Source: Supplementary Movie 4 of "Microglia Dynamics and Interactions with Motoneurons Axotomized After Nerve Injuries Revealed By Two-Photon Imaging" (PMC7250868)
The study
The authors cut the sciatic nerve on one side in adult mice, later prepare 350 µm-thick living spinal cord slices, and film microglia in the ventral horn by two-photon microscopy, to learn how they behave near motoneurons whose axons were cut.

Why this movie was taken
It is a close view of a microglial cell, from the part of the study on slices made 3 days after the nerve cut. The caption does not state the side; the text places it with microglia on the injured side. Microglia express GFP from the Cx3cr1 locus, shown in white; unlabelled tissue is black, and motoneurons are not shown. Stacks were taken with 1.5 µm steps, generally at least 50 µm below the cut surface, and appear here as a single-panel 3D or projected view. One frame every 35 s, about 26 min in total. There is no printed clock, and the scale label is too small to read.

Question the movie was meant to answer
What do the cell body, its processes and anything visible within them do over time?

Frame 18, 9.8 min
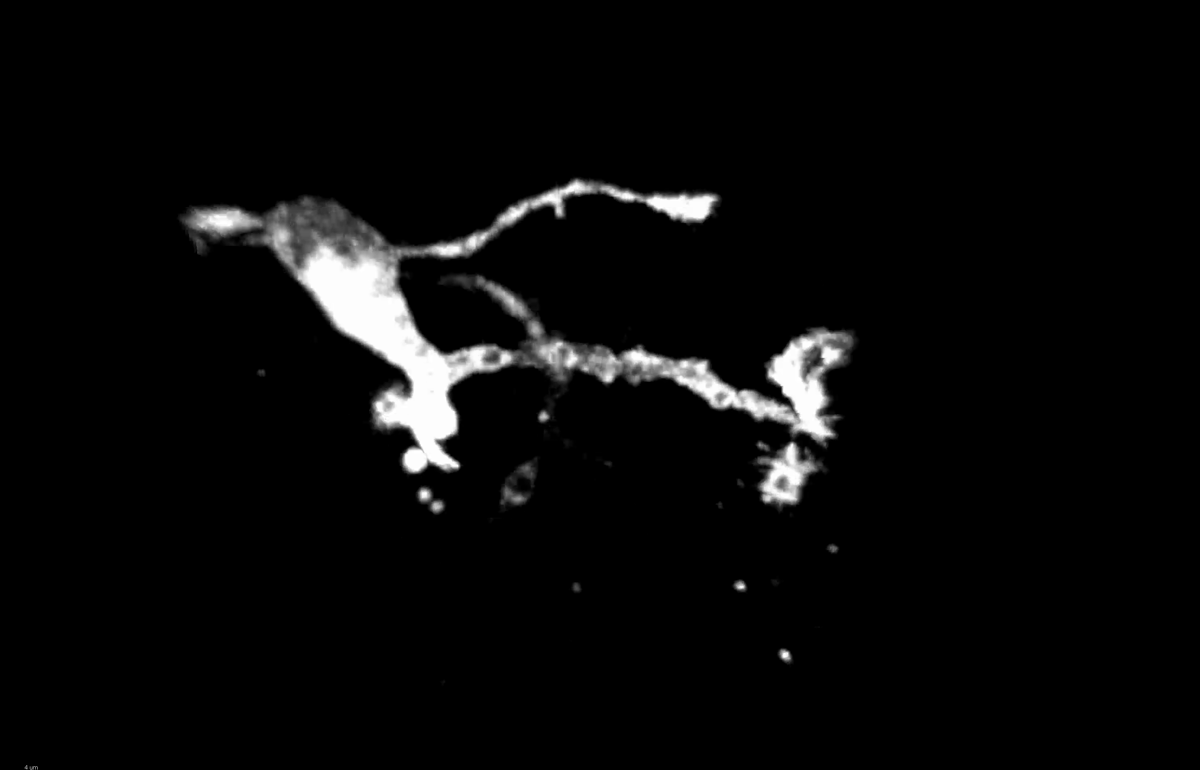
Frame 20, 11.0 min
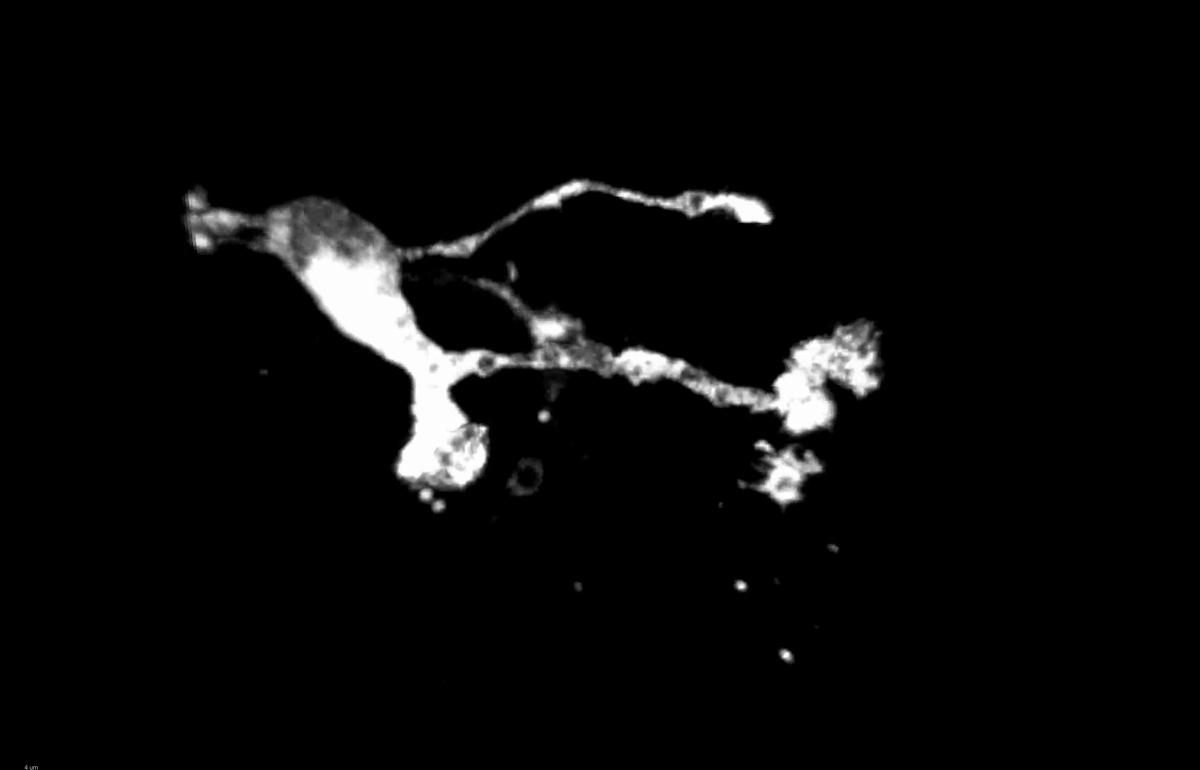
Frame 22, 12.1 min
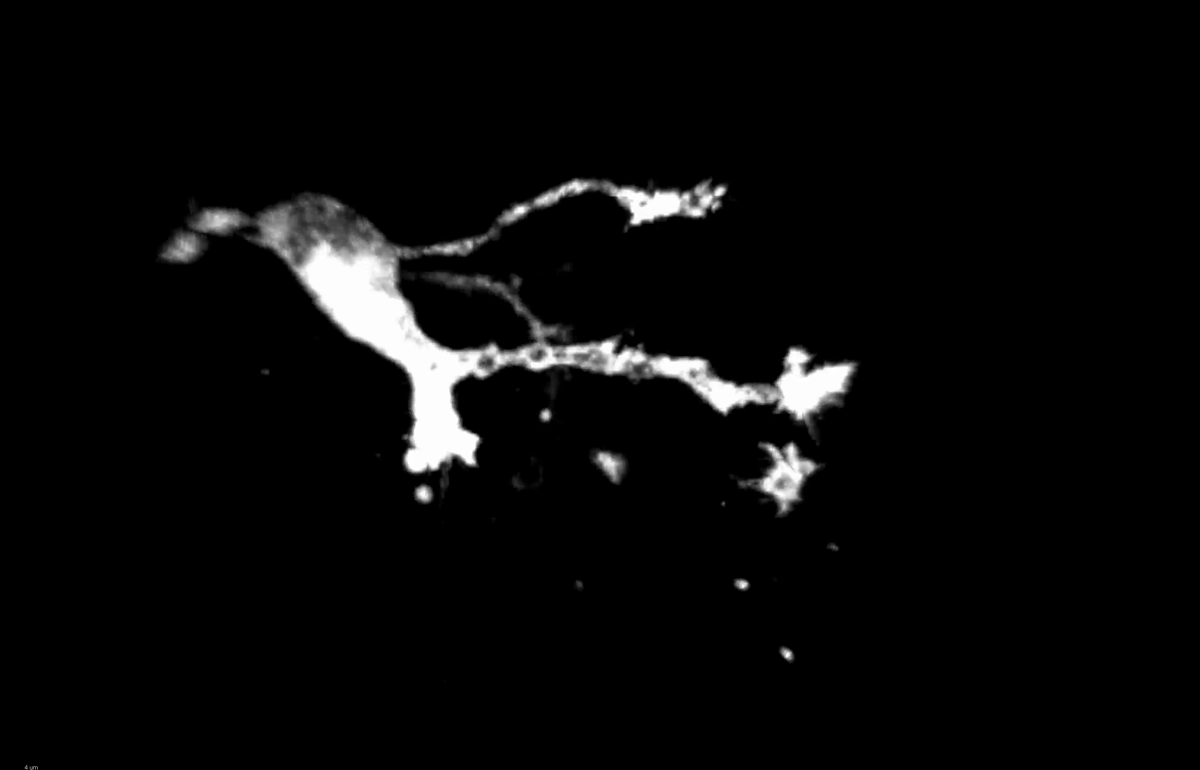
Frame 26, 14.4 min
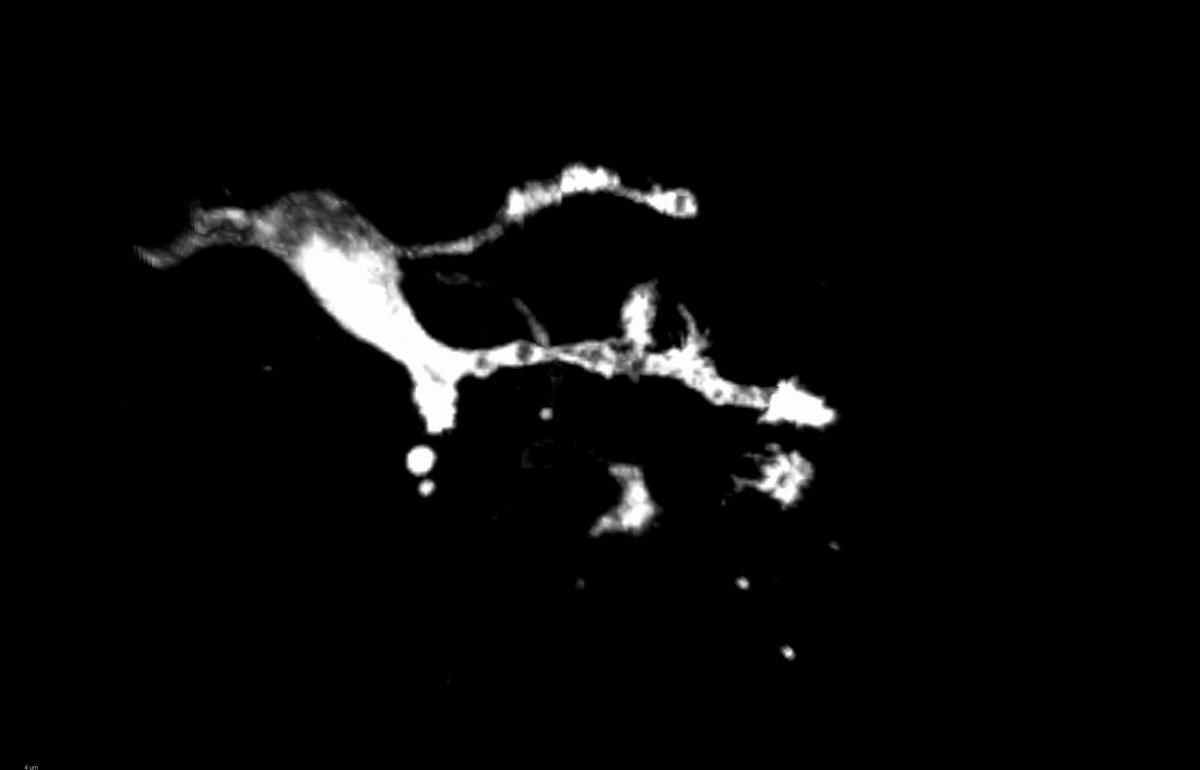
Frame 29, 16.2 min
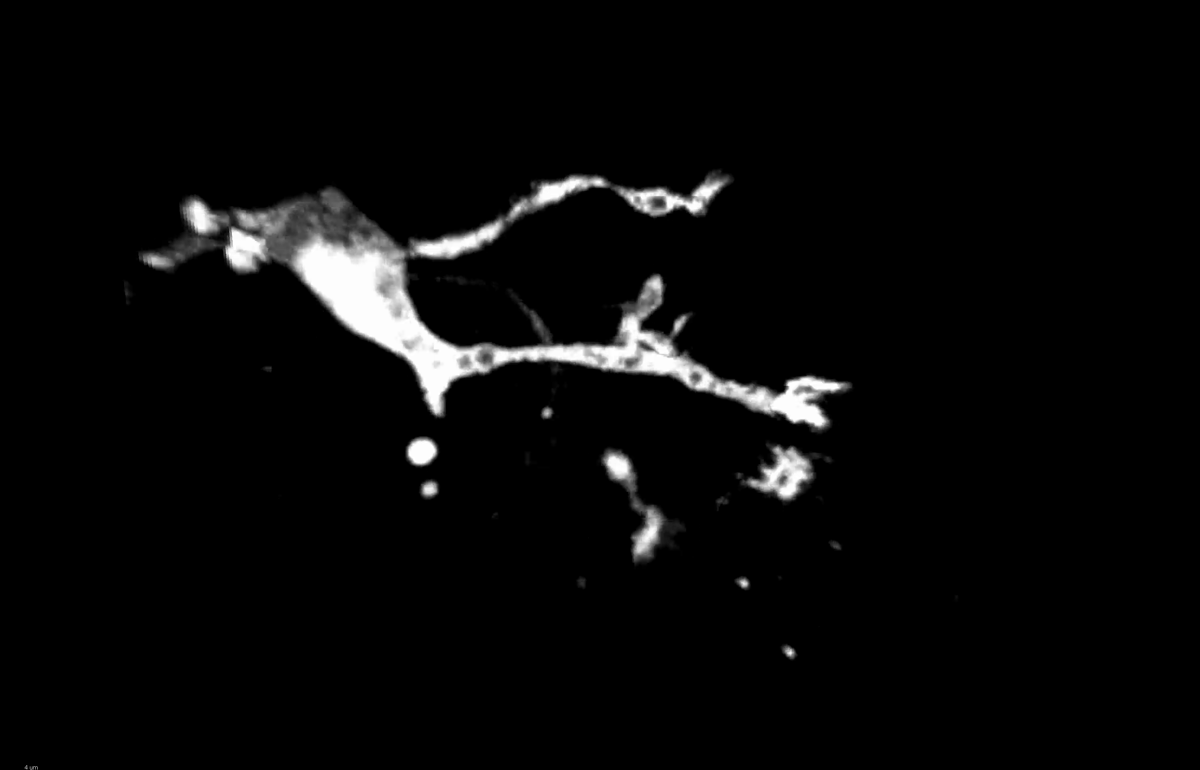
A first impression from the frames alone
A lasting vacuole seems to be born in the upper process during the movie. Frames: no clear core is visible near this tip early on. The tip bends into a hook at 6.4-6.9 min and contracts at 8.1-8.7 min. A small ring can be seen at 9.2 min, a clearer core at 11.0 min, and a persistent core from 13.9 min to the end. It then stays as tip lobes repeatedly form and vanish beyond it. Inference: this may be the movie's best candidate for formation of a compartment, by macropinocytosis or phagocytosis, whereas cup-like shapes elsewhere reopened. It could instead be an older vacuole unmasked by thinning cytoplasm, and continuity between 9.2 and 13.9 min is uncertain.

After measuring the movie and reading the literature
Microglial branch tip gains a lasting dark compartment
In one arm of one immune cell near injured nerve cells, a hollow compartment about 1.5 micrometres wide becomes visible near the tip part-way through the movie, stays to the end and shifts back toward the cell body; it was more likely made there than hidden before, but whether it sealed and what it holds are unknown.

Microglia near cut motor axons carry dark, GFP-free compartments that the authors call phagosomes and show moving toward the cell body. Is one made during this movie, near the tip of the upper process?

A dark core does become visible and last. In this single process (1 of 1), none is detected in frames 1-16, and one is detected near the tip in all 22 of frames 25-46, though glare almost hides it in frames 36-38. Its lumen is 10-14 px wide, roughly 1.5 um by a scale inferred from Fig. 3h. After drift correction it ends about 71 px nearer the cell body, with a pause. The tip also retracts, so transport and passive carriage are both possible.

The first reader's timing needs correcting. The ring at 9.2 min is a small side loop about 60 px behind the later site. The first core there is at 11.0 min, after a broad lamella and a pocket; a slit, a notch with no detected core (frame 24) and a dim ring at 13.9 min follow.

Could it be an older vacuole, hidden? The test partly went against a birth. Real rings planted into earlier frames could be hidden near the tip in most of frames 1-5, 10-13 and 18, and a plain disc of the rim's size fits the outline almost throughout. The case for birth rests on a few thin frames. In frames 9 and 14-16 a hiding place exists only nearer the cell body, and in frame 17 there is none anywhere, for 4 of 4 templates, with 10-14% of the ring sticking out. An old vacuole would have had to leave the tip, shrink, and return within a few frames. That is awkward but not impossible, and the small loop in frame 17 could be such a vacuole. Entry from outside the imaged depth also remains, since the tip was dim in frames 14-16. I put a new compartment at about 62%.

Neither of two other movies gives a clear repeat: the injured-side example was short-lived, and the control-side one may have come into view from another depth. Sealing, content and mechanism are untested; phagocytosis and macropinocytosis cannot be separated here.

The paper shows cups, one retracting, club-like endings, and retrograde phagosomes in the middle process of this movie, but I found no birth of one. Birth at branch tips followed by carriage to the soma is already described in zebrafish microglia. What is left is one likely instance of a known event in adult mouse spinal cord.

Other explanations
1. Older vacuole, masked and shifting along the process, about 22%. For: masking is real in frames 36-38 and possible near x=690 in most of frames 1-5, 10-13 and 18; the lump at x about 645 in frames 15-16 could hide one and the loop at 636 in frame 17 could be it, squeezed. Against: it would have to leave the tip area by frame 14, shrink in frame 17, and return about 55-60 px toward the tip by frames 18-20.
2. Older vacuole entering from outside the imaged depth, about 10%. For: tip dim in frames 14-16 and 25; possible example in movie 2. Against: the same site is saturated in frames 13 and 18.
3. Open fold rather than compartment, about 6% for the late ring; about even odds for frames 20-24. Against for the late ring: it keeps its size (12-14 px in the frames profiled from 26 to 44) while tip lobes come and go.

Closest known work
PMC9674339 (opened), nearest: zebrafish microglia form phagosomes at the tips of long branches and carry them to the soma; about 60% of cups close. Same: tip birth and movement toward the soma, live. Differs: zebrafish brain, membrane label, known apoptotic targets.
PMC7250868 (source, opened): cups and retrograde phagosomes in this tissue, no birth.
PMC4553390 (opened): zebrafish spinal microglia, protrusions tipped with cups, phagosome-like structure of about 10 um, known target.
PMC4958518 (opened): live phagocytosis of photoreceptors in mouse retinal explants.
Left as new: one likely instance in adult mouse spinal cord slice after nerve cut, target unknown.

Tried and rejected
- Drift as cause of the backward motion: corrected, the motion grows.
- Bleaching alone: mean image brightness falls about 17% (9.9 to 8.2), too little for core/rim contrasts of about 2-5 fold.
- My earlier width argument (22-25 px then, 26-30 px later): a bare 22 px disc fits the outline in nearly all frames, so width alone does not decide; replaced by planting real rings.
- Gain test: at x3 gain the frame 41 core vanishes and the frame 33 core nearly does; the other six stay visible.
- The 9.2 min ring as the same vacuole at the same place: wrong place.
- Script or crop faults redone: checks, and the second half of 34.

